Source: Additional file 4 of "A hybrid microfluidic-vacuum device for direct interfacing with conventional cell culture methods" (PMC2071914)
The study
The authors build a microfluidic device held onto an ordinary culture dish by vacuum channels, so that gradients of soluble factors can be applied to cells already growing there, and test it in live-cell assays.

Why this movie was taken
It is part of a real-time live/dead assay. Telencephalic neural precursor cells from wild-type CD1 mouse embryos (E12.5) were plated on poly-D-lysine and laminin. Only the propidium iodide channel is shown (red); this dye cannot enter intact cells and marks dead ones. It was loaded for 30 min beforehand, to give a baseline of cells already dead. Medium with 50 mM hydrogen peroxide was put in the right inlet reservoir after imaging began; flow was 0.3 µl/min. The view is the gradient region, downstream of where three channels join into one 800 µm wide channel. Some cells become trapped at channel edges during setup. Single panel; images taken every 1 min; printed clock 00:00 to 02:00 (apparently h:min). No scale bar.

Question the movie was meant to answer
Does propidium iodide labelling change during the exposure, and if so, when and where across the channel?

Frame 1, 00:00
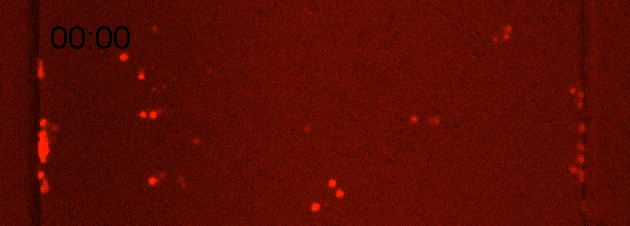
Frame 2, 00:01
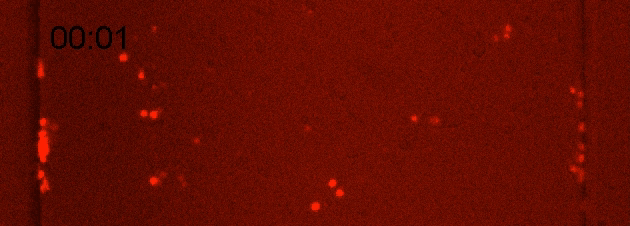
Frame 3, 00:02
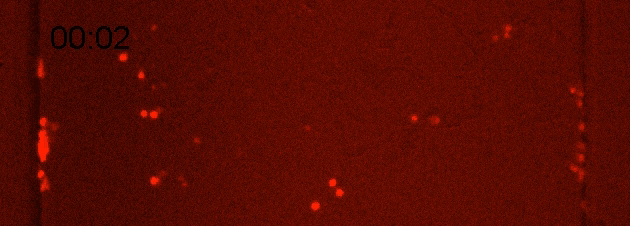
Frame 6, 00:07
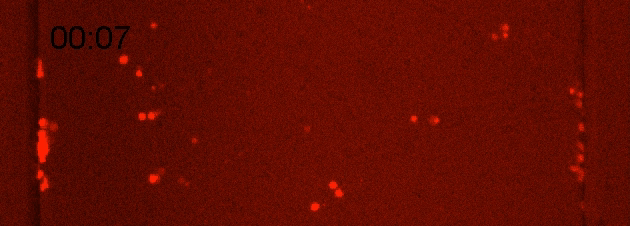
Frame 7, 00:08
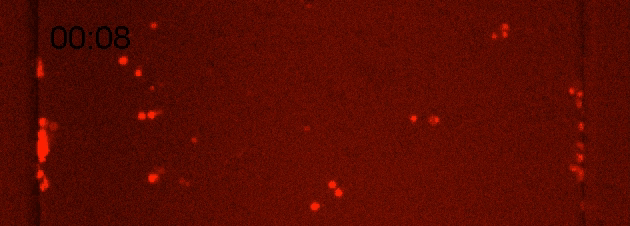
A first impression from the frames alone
Left-side corpses converge during the first ~45 min, then nearly all hold their spacing. The notes treat these shifts one cell at a time. Across the sheets they look collective and time-limited. Between 00:00 and about 00:42 the two upper corpses below the wandering one close from roughly 37 to 22 µm apart (my estimate, taking the channel as 800 µm wide). The bright pair goes from separated to touching, and the lower-left corpse approaches that pair. After about 00:42 these spacings hardly change to 02:00. The uppermost corpse also changes from fast reversals to a slow one-way creep. This could mean living precursors in a clump gathered their dead neighbours by contraction or crawling and then stopped. The stop falls close to the first new label on the right. Sublethal peroxide at low dose, light or flow stress, or simply finished compaction could each cause it. If it is sublethal arrest, corpses act as passive reporters of living-cell motility where propidium iodide shows almost nothing.

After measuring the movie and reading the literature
Cells stop moving without dead-cell staining
In one filmed field, brain precursor cells on the low-peroxide side of a channel stopped moving, with the dead cells they were carrying, within about an hour, while almost none there took up the dead-cell dye by two hours and cells in peroxide-free channels of the device kept moving.

Tests that could not be run come first: no movie gives local peroxide dose, a peroxide-free gradient region, a pre-exposure baseline, washout or a replicate. Cause and reversibility are therefore inferred.

The dye movie shows dead cells, yet on the left they move. Of nine left corpses tracked, seven slow from about 4-6 µm per 10 min to near the level of wall-stuck corpses after about 00:50; one slows later and one hardly moved at all. Three of four key distances shrink and then hold (38 to 22 µm; 98 to 77; 96 to 81). The fourth widens, 57 to 76 µm, before freezing. The event is a shared stop rather than a convergence.

The phase-contrast movie S3 covers the same field. Left corpses lie in or beside a band of living cells, and corpse steps follow nearby cell flow (r = 0.66 and 0.51 over 342 steps, with two poor individual matches). So most are carried. The living cells themselves stop: 20 of 20 initially moving left tiles slowed by more than half and none moved at 01:10-01:43. In the two peroxide-free channels of S1, 53 of 53 initially moving tiles still moved then. An isolated cell and wall cells also stop, against simple completion of compaction.

Several measurements are weaker. The order of stopping from the peroxide side is modest (rho -0.45 over 27 neighbouring tiles) and not monotonic (41, 25 and 33 min from left to middle), so I do not claim a clean front. Mid and right areas were mostly quiet when filming began (5 of 31 and 6 of 36 tiles moving). In S2, one loose corpse in a peroxide-free channel moves to the end and another until it leaves view, but one wall-side corpse also stops. A stopped corpse alone is therefore not specific to peroxide; the S1 against S3 comparison carries the argument.

Dye labelling misses the stop. At x < 350 px, one clearly new spot appears by two hours, among roughly 45-50 cells by eye in the left quarter. Figure 2 plots 1-2% labelled in the low-dose half. The paper reports right-to-left labelling and captions S3 as cells dying from right to left, but does not describe motility of these cells (Figures 1 and 3, checks, show other things).

Peroxide halting active transport before neuronal damage is known (PMC3407799), as is reduced migration of cancer cells under oxidative treatment (PMC12691324). What is left as new is this stop in dye-negative mouse precursors in one gradient field. It is a caution, not a mechanism: at two hours, dye-negative need not mean unaffected.

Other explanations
Clump compaction simply finished, about 15%. For: one wall-side corpse in a peroxide-free S2 channel also stops after about 00:30. Against: an isolated left cell and wall cells stop too, and 53 of 53 peroxide-free S1 tiles keep moving.
Light, dye, flow, temperature or seal stress local to the gradient region, about 8%. Against: the upstream channels share dye, dish and pump and stay motile. Not excluded, because no peroxide-free gradient region was filmed.
Stage drift, refocus or repeated frames, about 1%: pair distances are drift-free and no frames repeat.
Corpses pushed by flow rather than carried, about 1%: they move in different directions, with the local cells.
Within the best explanation, reversible inhibition versus commitment to death: cannot tell.

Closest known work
PMC3407799 (opened, passages): 100 µM peroxide inhibits axonal transport in rat hippocampal neurons within an hour, hours before axon degeneration. Same: active movement fails before visible damage. Differs: organelles, not whole cells; no gradient.
PMC12691324 (opened, passages): oxidative treatment (manganese porphyrin plus ascorbate) reduces MCF-7 migration over 8 h, and dye uptake is followed separately by time-lapse. Same: motility and propidium iodide under oxidative stress. Differs: cancer cells, hours, no gradient; in the passages read the two are not compared in one field.
PMC13257296 and PMC4497651 (not opened; abstract starts only): glioblastoma migration under ascorbate-derived peroxide, and spinal progenitor survival under peroxide.
PMC2071914 (source, opened).
Left as new: arrest of mouse telencephalic precursors in the dye-negative part of a peroxide gradient, reported by carried corpses. Nine searches found no such report; they cover openly licensed titles and abstracts only.

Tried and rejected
Simple peak tracking merged the touching pair; refitted in a check. General convergence rejected: one distance grows by about 19 µm. A shared event with the first right-side labels (about 00:51-00:55) is not supported: stop times are scattered across the field. A clean travelling front, suggested by bands, weakened to rho -0.45 in tiles, so it is not claimed. S2 corpse controls: several tracks failed (Mtop left view; wall380_161 and wall380_134 jumped or merged; L unusable after about 01:05) and one wall corpse stopped, so S2 is called mixed. Right-side S3 motion up to about 01:10 looks like contraction and rounding and was left out of the stop-time test.

